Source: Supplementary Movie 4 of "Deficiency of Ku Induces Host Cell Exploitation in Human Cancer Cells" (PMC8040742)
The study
The authors delete XRCC6, the gene for the DNA-repair protein Ku70, in the human colorectal cancer line HCT116 and use live imaging to follow how the surviving cells behave and interact. Deletion is conditional (Cre/loxP) and triggered by 4-hydroxytamoxifen.

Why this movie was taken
It follows one cell, marked by yellow arrows, among its neighbours. Cells were treated with 10 nM 4-hydroxytamoxifen for 5 days. Two differently labelled populations were mixed 1:1 one day before imaging: one with green nuclei (H2B-EGFP), one with red nuclei (H2B-mRFP). Each population also received a membrane reporter of similar colour (Palm-EGFP or Palm-tdTomato), visible in only a small fraction of cells. Left panel: phase contrast; right panel: the same field merged with green and red fluorescence. Frames were taken every 5 min; the printed clock, read as h:min:s, runs from 00:00:00 to 23:15:00. Scale bar 25 µm.

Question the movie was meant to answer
How do the marked cell's position, shape and nucleus change over time, and what contact, if any, does it have with neighbouring cells?

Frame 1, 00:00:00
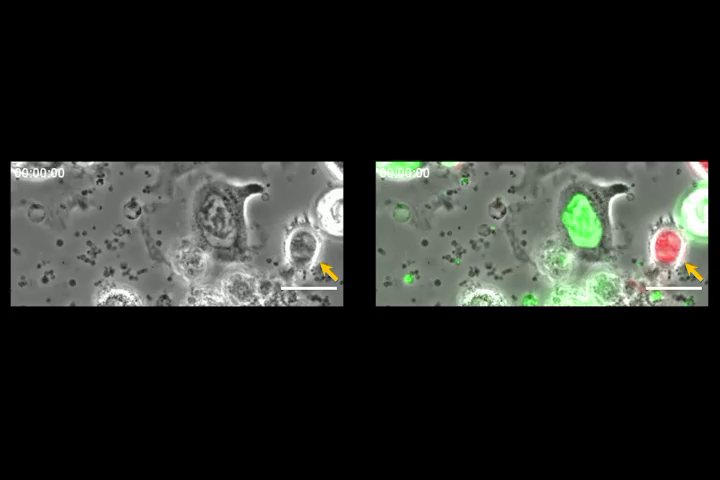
These are HCT116 colorectal cancer cells, an epithelial line that normally spreads flat and grows in cohesive islands. Ku70 pairs with Ku80 to cap broken DNA ends for non-homologous end joining. Loss of Ku80 in HCT116 costs telomere length and viability, whereas a Ku70 knockout in 293 cells lost viability without telomere shortening (PMC10374653), so what Ku loss does to a cell is not only a telomere question. The line starts with one floxed Ku70 allele and no second copy, so after five days of 4-hydroxytamoxifen a single recombination should leave a cell losing Ku70, though no reporter here shows which cells did. Because the H2B labels were mixed only a day ago, nuclear identity reveals each cell's population of origin, so the movie can test whether the marked cell stays separate from its neighbours, adheres, or interacts more intimately.

The culture already looks stressed: rounded, granular, probably dying cells cluster below, and small debris litters the substrate. The marked cell is compact, with an intact H2B-mRFP nucleus about 12–14 µm across. Its phase halo indicates a rounded, weakly spread body, and short projections on one side could be filopodia or retraction fibres. A cell-free gap of over 10 µm separates it from a flattened H2B-EGFP cell, whose nucleus is much larger, roughly 17 by 24 µm; this may reflect polyploidy after failed division, or simply extreme spreading. A rounded EGFP-labelled cell lies much closer on its other side, possibly touching, but phase halos obscure the boundary.

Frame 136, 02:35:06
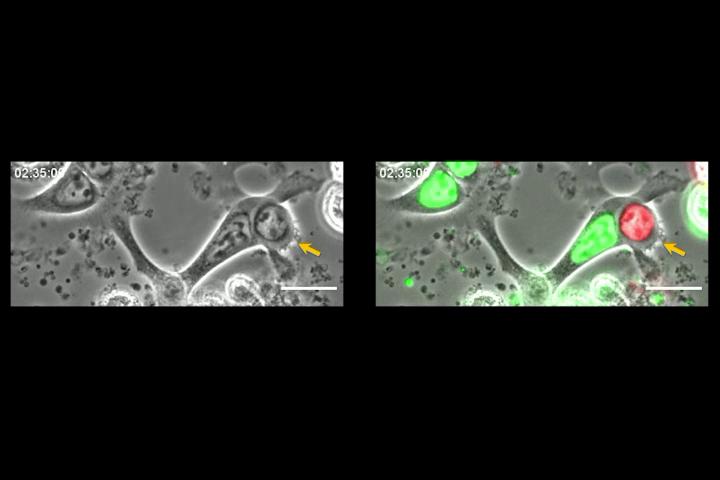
The H2B-EGFP cell closes the gap and establishes broad contact with the marked cell, which flattens as it is met. The EGFP cell swings its body around and spreads a thin lamella toward its neighbour within the first hour, reaching it between roughly 01:20 and 01:45. The concave edges and long, U-shaped trailing process suggest a contractile cell pulling between distant adhesions. The marked cell also shifts about 18 µm toward it, away from the rounded EGFP cell, so any earlier contact there was not lasting.

By 02:10 the two nuclei nearly abut, and the EGFP nucleus has narrowed, its facing side flattened. The marked cell loses its halo on the contact side, consistent with close adhesion or overlap, while the partner's lamella appears to extend around its upper side; bright projections remain on its free side. Its nucleus stays round and intact but widens in outline by about half, from roughly 125 to 190 µm², as expected when a rounded cell spreads and its nucleus is pressed flat. Cadherin-based adhesion is plausible, as is early cell-in-cell engulfment, but a seam still separates the cells and the H2B labels remain separate, so fusion is not shown.

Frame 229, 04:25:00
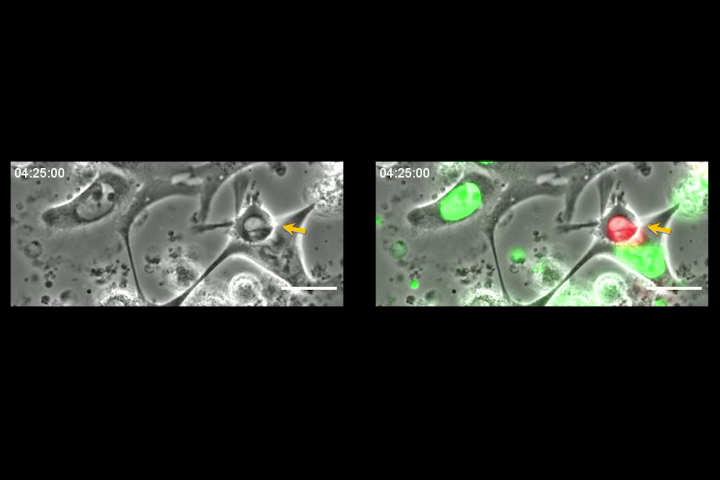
The two cells stay in contact, but their shared boundary changes from a stretched abutment to a crowded, overlapping one. From 02:55 to 03:30 the marked cell flattens against its partner, and its nucleus deforms from round to an elongated teardrop while the H2B-EGFP nucleus moulds and turns along the seam. Such matched shapes suggest the cells press or pull on each other through actomyosin tension.

From about 03:45 the marked cell contracts. Its halo returns, and by 04:25 thin, straight processes radiate from a small angular body, probably retraction fibres or persistent adhesions holding it under tension. Its free side is now exposed, which weakens the earlier reading that the partner's lamella was wrapping around it.

The H2B-mRFP signal increasingly overlaps the EGFP nucleus's edge, and by 04:25 a fainter lobe extends past the bright cell border toward it. The nucleus may be squeezing or tilting over or under the partner; early invasion is possible, but neither engulfment nor fusion is established.

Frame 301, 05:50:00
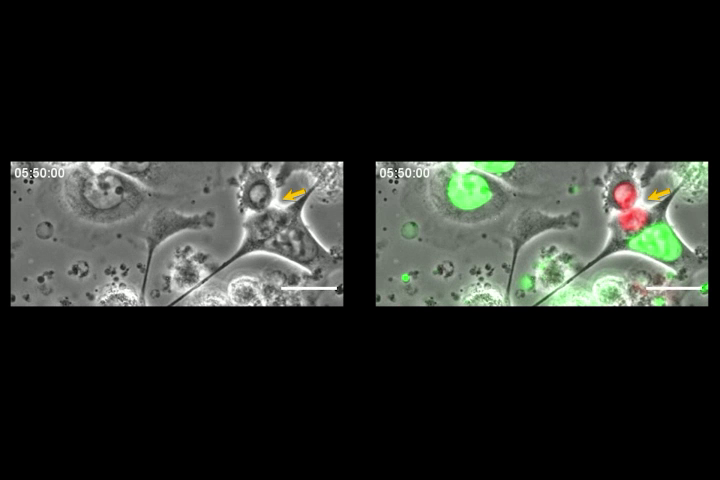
The marked cell is pulling away from its partner while more than half of its nucleus stays caught behind, so the nucleus is drawn through a narrow constriction. From 04:25 to 05:05 the far edge of the H2B-mRFP nucleus and the waist move about 7–9 µm away from the partner, yet its edge next to the H2B-EGFP nucleus stays where it was. The lobe inside the partner's outline therefore did not advance; the cell body slid off chromatin that already overlapped the partner. By 05:05 the nucleus is an hourglass: one lobe lies in the marked cell, and a slightly larger one, with about 60% of the signal, lies beside the H2B-EGFP nucleus. Both persist to 05:50.

The two lobes are unlikely to be daughters of a division, because they form from one interphase nucleus in about half an hour without condensing into a metaphase plate, and signal still meets at the waist. Traction by the marked cell's outer processes, with actomyosin contraction of its body, probably supplies the pull; the body rounds up and its long side process is gone by 05:50.

The trapped lobe may have lain over, under or inside the partner. A membrane-bound pocket and a local fusion pore both remain possible; the membranes are not resolved, and the H2B labels have not mixed.

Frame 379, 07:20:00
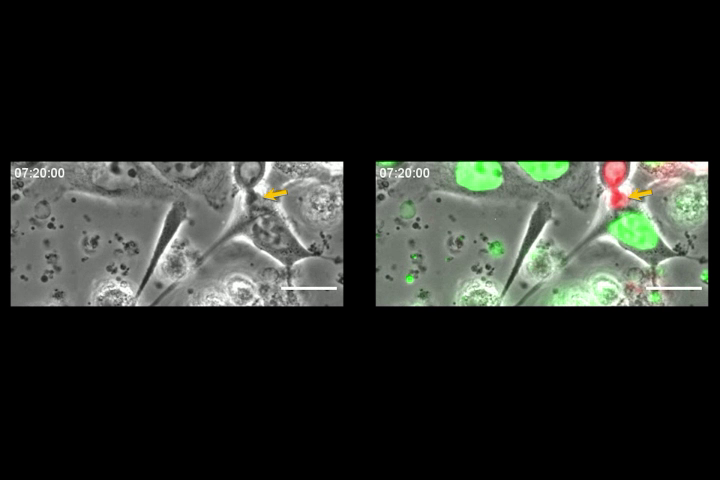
The marked cell keeps withdrawing, and chromatin drains from the trapped lobe back toward its body. The lobe inside the partner's outline holds about 60% of the H2B-mRFP signal at 05:50 but only about 40% by 07:00, and its area nearly halves, while the rear lobe keeps its signal. The lobe draws back from the H2B-EGFP nucleus by 06:35, opening a gap of a few micrometres, and sharpens into a wedge pointing to the constriction. By 07:20 it sits in a narrow, bright-edged neck between the cells, and H2B-mRFP signal runs through the waist to the rear lobe. That continuity favours one stretched nucleus, though overlap of two closely spaced lobes is not excluded. Some of the lost signal may reflect compaction or focus.

The marked cell's body moves further from its partner, so the pair is probably pulling against each other. The partner gives up its anchor on the far side near the granular cell by about 07:00, and its lower far margin narrows, while its long arm on the other side stays in place. Its nucleus shortens and turns toward the contact, narrowing the gap again.

The nuclear labels remain unmixed. Retreat argues against steady engulfment, but the membranes still cannot distinguish a membrane-bound pocket from a fusion pore.

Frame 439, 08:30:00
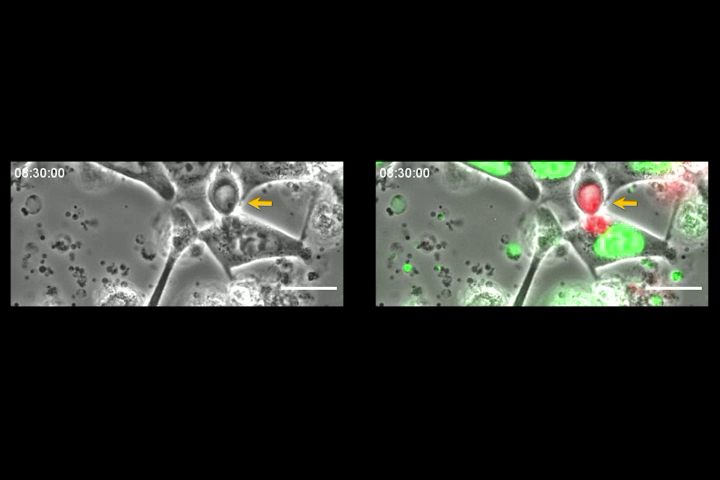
The withdrawal stalls: the trapped nuclear lobe keeps about 40% of the H2B-mRFP signal, while the partner's nucleus comes up against it. The H2B-EGFP nucleus moves about 6 µm toward the neck by 07:35, and by 07:40 the lobe is wedged against it. From 07:55 the lobe sits flush along its side within the partner's outline, broadening from a wedge into a blunt, slightly bilobed mass by 08:30. Its area and share of the signal hardly change, so chromatin is not flowing back into the partner. The thin overlap at their border suggests nuclei pressed or partly stacked, not mixed chromatin.

The marked cell's remaining body rounds up inside a full halo, its nucleus nearly filling it. A bright gap separates the two H2B-mRFP lobes from 07:40 to 08:15, though halo could hide a thin bridge; by 08:30 the rear lobe tapers back to the waist.

The partner meanwhile respreads on its far side. Its long arm proves to be forked: the branch point with a second, nucleus-free strand comes into view by 07:40–07:50 and slides up to the body by 08:25. That strand was the other end of its U-shaped process around 03:20, so it is probably the partner's own, and its pull probably drew body and lobe together. Fusion remains unproven: H2B exchanges slowly, so separate labels cannot exclude shared cytoplasm.

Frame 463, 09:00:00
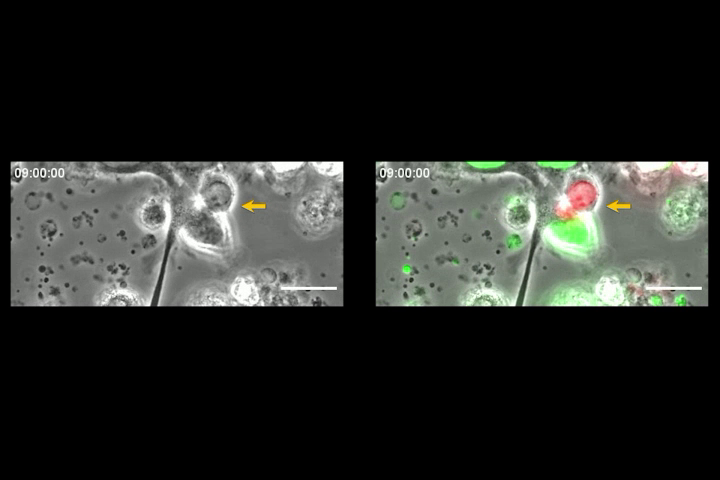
The partner abruptly loses its spread shape and recoils around the contact, carrying the marked cell's trapped nuclear lobe with it. Until 08:50 the partner stays stretched between a long tapering arm on its far side and the forked process on the other, with the H2B-mRFP lobe pressed against its nucleus. By 08:55 the far arm has let go, and by 09:00 the cell is a compact, bright-edged body drawn onto the forked process, which holds; its H2B-EGFP nucleus falls from about 240 to 155 µm² in outline. Collapse within ten minutes suggests failed adhesion under stored actomyosin tension. Mitotic rounding or early death is less likely but not excluded, as halo hides chromatin detail; no fragmentation is evident.

Just before this, the lobe becomes clefted and a broader H2B-mRFP bridge joins it to the rear lobe, favouring one deformed, multilobed nucleus. After the recoil, the rear nucleus is rounder and closer to the partner, while the trapped lobe looks smaller and blurred, probably tilted or squeezed between the bodies. The wider signal overlap fits stacking, not mixed chromatin. The contact withstands the recoil, indicating firm attachment, but whether by adhesion, invasion or fusion remains unresolved.

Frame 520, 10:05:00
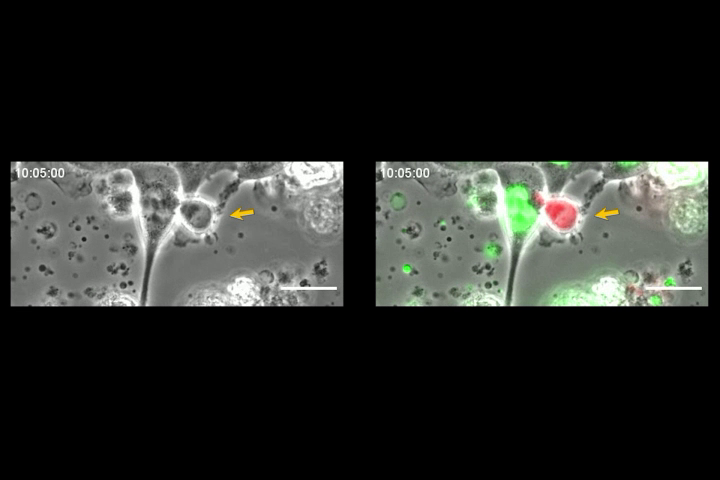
The marked cell's nucleus resumes its withdrawal from the partner. Until about 09:20 the trapped H2B-mRFP lobe lies against the H2B-EGFP nucleus with clear overlap. From 09:40 it narrows, and by 10:05 only a small fragment-like lobe remains at the neck, separated from that nucleus. The rear nucleus broadens from roughly 11–12 to 14 µm and gains a fold, so chromatin probably flows back through the constriction; tilting could exaggerate the change. This favours one connected, elastic nucleus.

Meanwhile, the partner respreads from a rounded body into a spindle along the dark process that stayed attached through the recoil, its nucleus elongating and becoming indented. This makes mitosis or early death unlikely explanations for the recoil. Its stretching probably flattened the space the lobe had occupied. The partner's nucleus lines up with that process, as expected if the process is its own remaining anchor.

The cells still touch at the neck, and their H2B labels remain separate.

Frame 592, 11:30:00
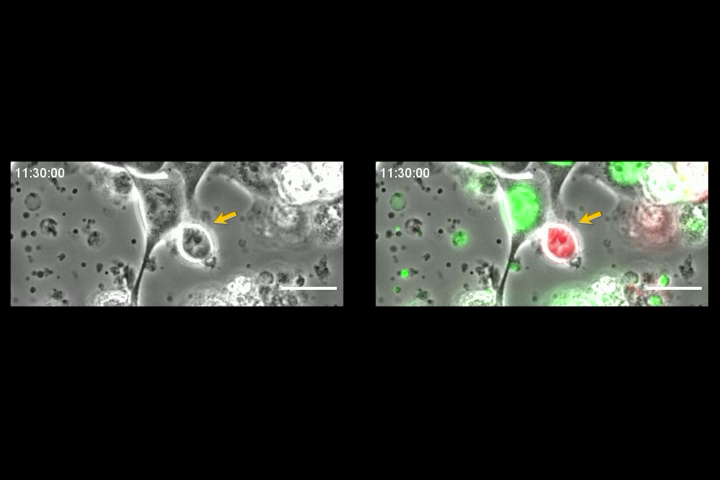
The marked cell recovers its whole visible nucleus from the contact, then rounds up while still attached to its partner. The remaining H2B-mRFP lobe fades and narrows by 10:20 and is gone by 10:35, when the main nucleus ends in a blunt point at the neck. By 11:00 that point has relaxed into an oval. This retraction settles my earlier wavering in favour of one connected nucleus. No H2B-mRFP remains detectable in the partner, though a tiny fragment could be missed.

The partner's nucleus loses its indentation as the lobe leaves, so the lobe was probably pressing on it. As the marked cell shifts away, the partner draws out into a broad, tapering neck toward it, showing that the attachment bears tension. The marked nucleus's folds and patches probably reflect slack envelope after squeezing; early condensation is possible.

Full engulfment is not seen. In entosis the inner cell sits in a spacious vacuole and the host nucleus becomes a crescent (PMC7563411), and neither was evident here, so tight overlap or a shallow pocket between the cells is the simpler reading. Fusion is not needed, but a cytoplasmic bridge remains possible.

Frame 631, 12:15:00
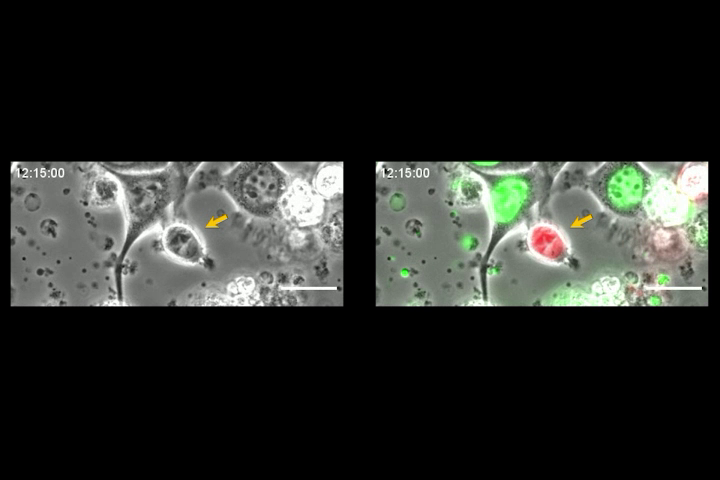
The marked cell stays tethered to its partner, and the pair moves as a mechanical unit while slowly pulling apart. Both cells shift about 6–7 µm in the same direction, and their nuclear centres separate by only a few micrometres. The connecting region draws into a narrower, bright-edged neck, so the attachment still seems to carry load. The partner's dark process sweeps along with its body and runs continuously into its cytoplasm, which further supports its being the partner's own arm.

At its free end, the marked cell shows a small fan of thin processes by 11:55, bunched again by 12:15. These may be filopodia or retraction fibres anchoring it opposite the neck. Its halo thins slightly, suggesting modest flattening. Its nucleus stays whole and patchy without forming a metaphase plate, which weakens early condensation and favours lasting folds. No H2B-mRFP reappears in the partner, but whether a cytoplasmic bridge remains in the neck is unresolved.

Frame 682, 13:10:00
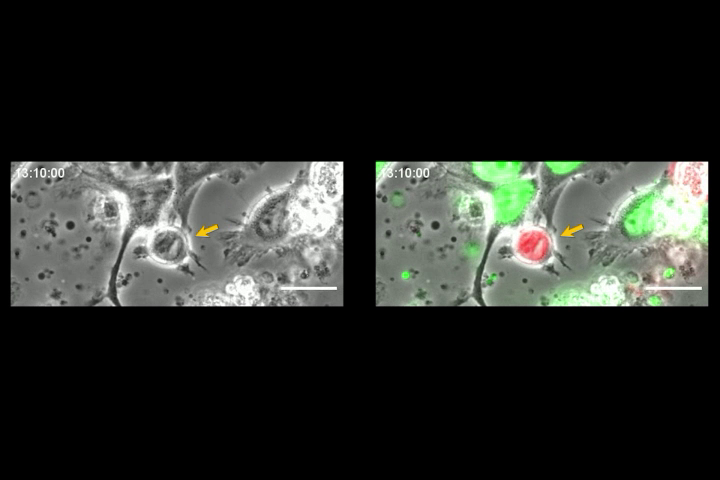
The marked cell stops drifting away and is drawn slightly back toward its partner, with nuclear centres closing from about 26 to 23 µm. The neck shortens but persists, so the attachment still holds. New short processes appear on the marked cell's side nearer the partner's arm and persist from 12:35, while others remain at its free end; these are probably filopodia or retraction fibres. Its nucleus becomes rounder but keeps a stripe-like fold without a metaphase plate, and the H2B labels stay separate.

The larger change is in the other flat H2B-EGFP neighbour. Its arched cytoplasmic link toward the partner's side thins by 12:55 and is reduced to fine, straight threads by 13:00. The cell shifts about 4 µm in those five minutes, and its nucleus elongates, consistent with elastic recoil and retraction fibres after adhesion fails. It ruffles and extends spikes toward the marked cell, but a cell-free gap of more than 10 µm remains. The original pair came together mostly before this release, so it is unlikely to be the cause.

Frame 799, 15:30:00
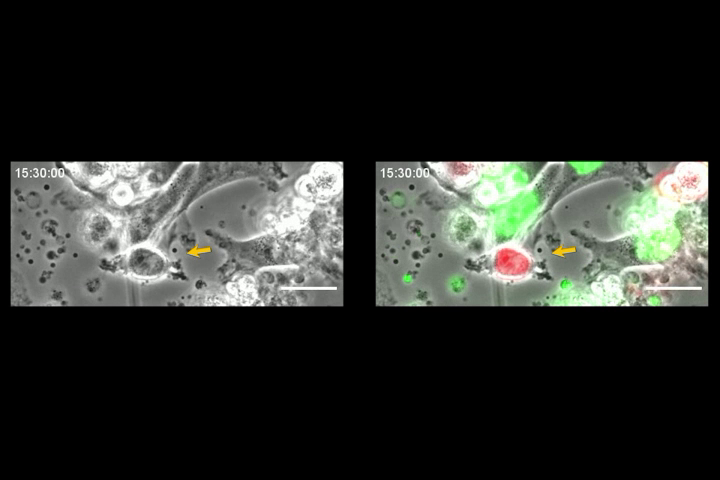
The partner loses its long arm while the marked cell holds the contact and spreads. The arm is still intact at 14:20 but gone by 14:45, leaving faint straight lines where it had run, probably retraction fibres or residue after its distal adhesion failed. The partner's nucleus barely recoils, so its other attachments must still support it, possibly including the marked cell.

Over the interval the marked cell shifts about 12 µm, but the nuclear centres end roughly as far apart as before (about 22 µm). From 14:45 its processes anchor it on opposite sides, and by 15:30 its halo thins and its nucleus becomes blunt and angular, about 15 by 12 µm, consistent with flattening under tension across the contact. The stripe-like fold softens as the nucleus spreads, fitting slack envelope being taken up rather than condensation.

Bright strands along the partner's side now converge on the contact, perhaps taut cell edges. No H2B-mRFP re-enters the partner, and a cytoplasmic bridge remains unresolved.

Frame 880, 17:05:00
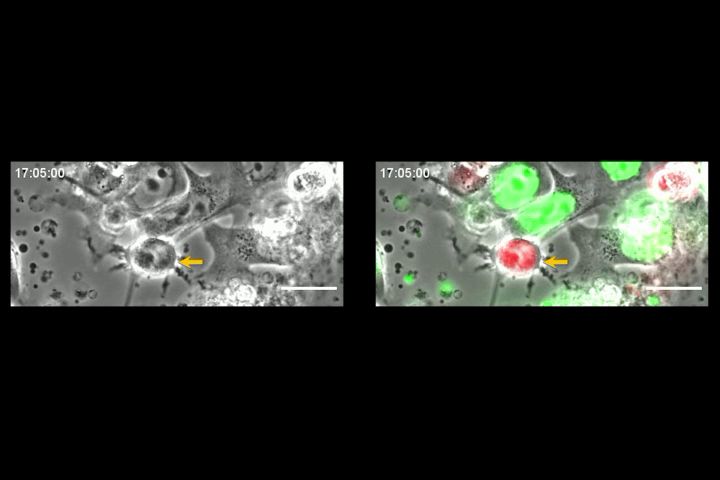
The marked cell rounds up but keeps its grip on the partner. Its side anchors give way to short, straight processes all around the body from about 16:15, with a fuller halo; these are probably retraction fibres left by a contracting margin. The nucleus also becomes rounder and larger in outline, rising from about 150 to 190 µm² by 16:15 and measuring about 17 by 14 µm at 17:05, which argues against shrinkage from death. Mitotic entry is possible, but no metaphase plate forms, and dark phase structures such as nucleoli can exaggerate patchiness in the merge.

The partner's nucleus swings sideways and lies oblique to the contact by 17:05, while the nuclear centres stay about 20–22 µm apart. It probably turns under its own cytoskeletal pull and crowding from a flat H2B-EGFP neighbour, whose nucleus is set off by a bright seam. The neck persists without H2B-mRFP re-entering the partner.

Spreading lamellae meanwhile nearly close the large cell-free space beside the pair, leaving only a narrow bare gap beside the marked cell. Later invasion is not evident, and a cytoplasmic bridge remains unresolved.

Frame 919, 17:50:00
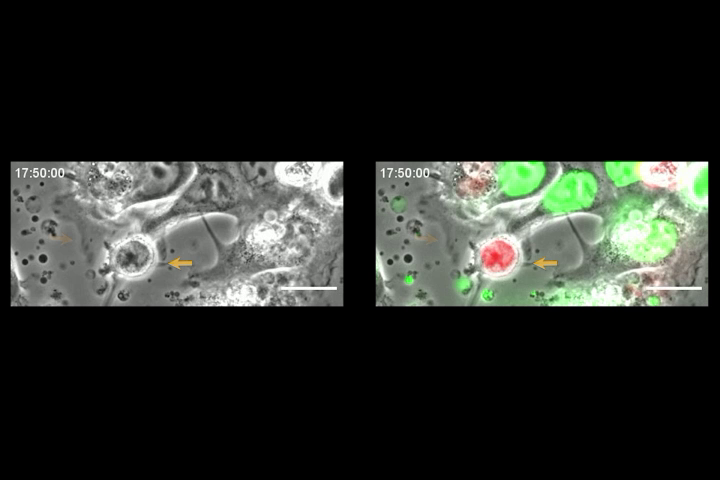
The marked cell rounds up into an almost smooth sphere as the partner pulls away, stretching their attachment instead of snapping it. After a brief elongation at 17:10–17:15, the marked cell thins out the processes facing the bare gap by 17:35–17:40. By 17:50 only a few on the opposite side and long, straight fibres below remain, probably retraction fibres. Its nucleus stays whole and roughly 15 µm wide. It looks patchier where dark phase structures overlie it, but its H2B-mRFP signal is no more uneven than before, so chromatin condensation is not shown. Rounding alone leaves mitotic entry possible, but simple detachment under the changing pull is at least as likely.

The partner's nucleus moves about 14–16 µm away and relaxes from an elongated to a broader shape. Nuclear centres separate from about 21–24 to 44 µm, leaving a long cytoplasmic tail that still reaches the marked cell's border. Whether this is adhesion or a cytoplasmic bridge is unresolved; the H2B labels remain separate.

The bare space also reopens: a lamella crossing it narrows to a taut dark strand, so the earlier closure was temporary.

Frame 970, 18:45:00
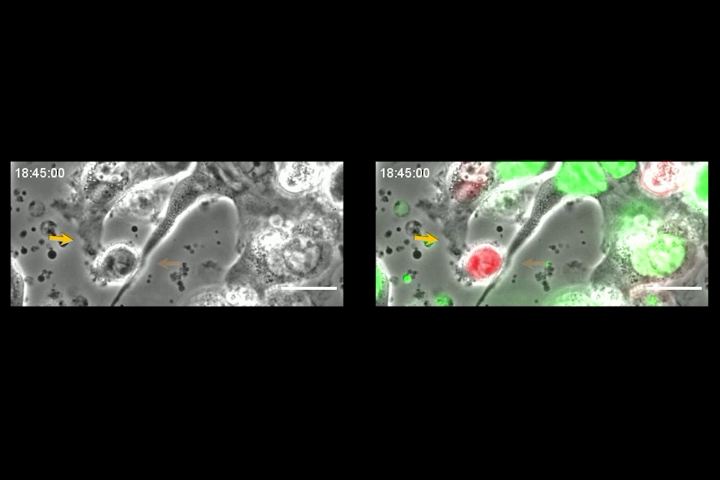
The marked cell slips away from the partner's main body, and their end-on attachment becomes a side-by-side contact along the partner's arm. At 18:00 it is stretched into an oval pointing along the tail, nucleus included, so the attachment still pulls; by 18:10 it rounds again and shifts away, suggesting that tension has dropped. The tail then fills with granular cytoplasm, and by 18:40 it is a thick arm running past the marked cell. Because it continues into the straight fibres below, some of those I called the marked cell's retraction fibres probably belong to the partner. Tight adhesion or a cytoplasmic bridge at this contact remains unresolved.

The H2B-mRFP nucleus stays whole, smooth-edged and patchy, with no metaphase plate nearly an hour after rounding, which weakens mitotic entry, though delayed mitosis is possible. No H2B-mRFP enters the partner.

The strand across the bare space disappears by 18:30, and the space widens, probably as adhesions fail. A granular, faintly EGFP-positive neighbour becomes visible above; its health and origin are unclear.

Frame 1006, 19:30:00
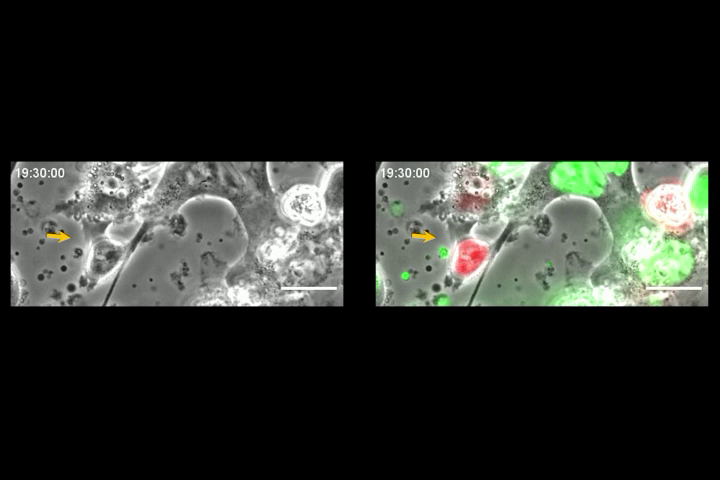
The marked cell elongates along the partner's arm, then respreads without dividing. Between 19:00 and 19:15 its body and nucleus draw into a lens shape aligned with the arm, suggesting tension or squeezing along that contact. By 19:25 its nucleus broadens, and by 19:30 the cell is angular, with a much weaker halo and processes extending away from its body. Return to a flatter interphase form with no metaphase plate makes mitosis an unlikely reason for the earlier rounding; temporary loss of adhesion fits better. Its H2B-mRFP nucleus stays whole, with dark patches that may be nucleoli.

The partner's arm thins into a taut strand as its granular cytoplasm withdraws toward the body, and it sweeps toward the marked cell, which shifts about 6 µm the same way. They remain closely apposed, but a halo hides whether they still touch; no transfer of H2B label is visible. The bare pocket above shrinks as neighbouring cells crowd in.

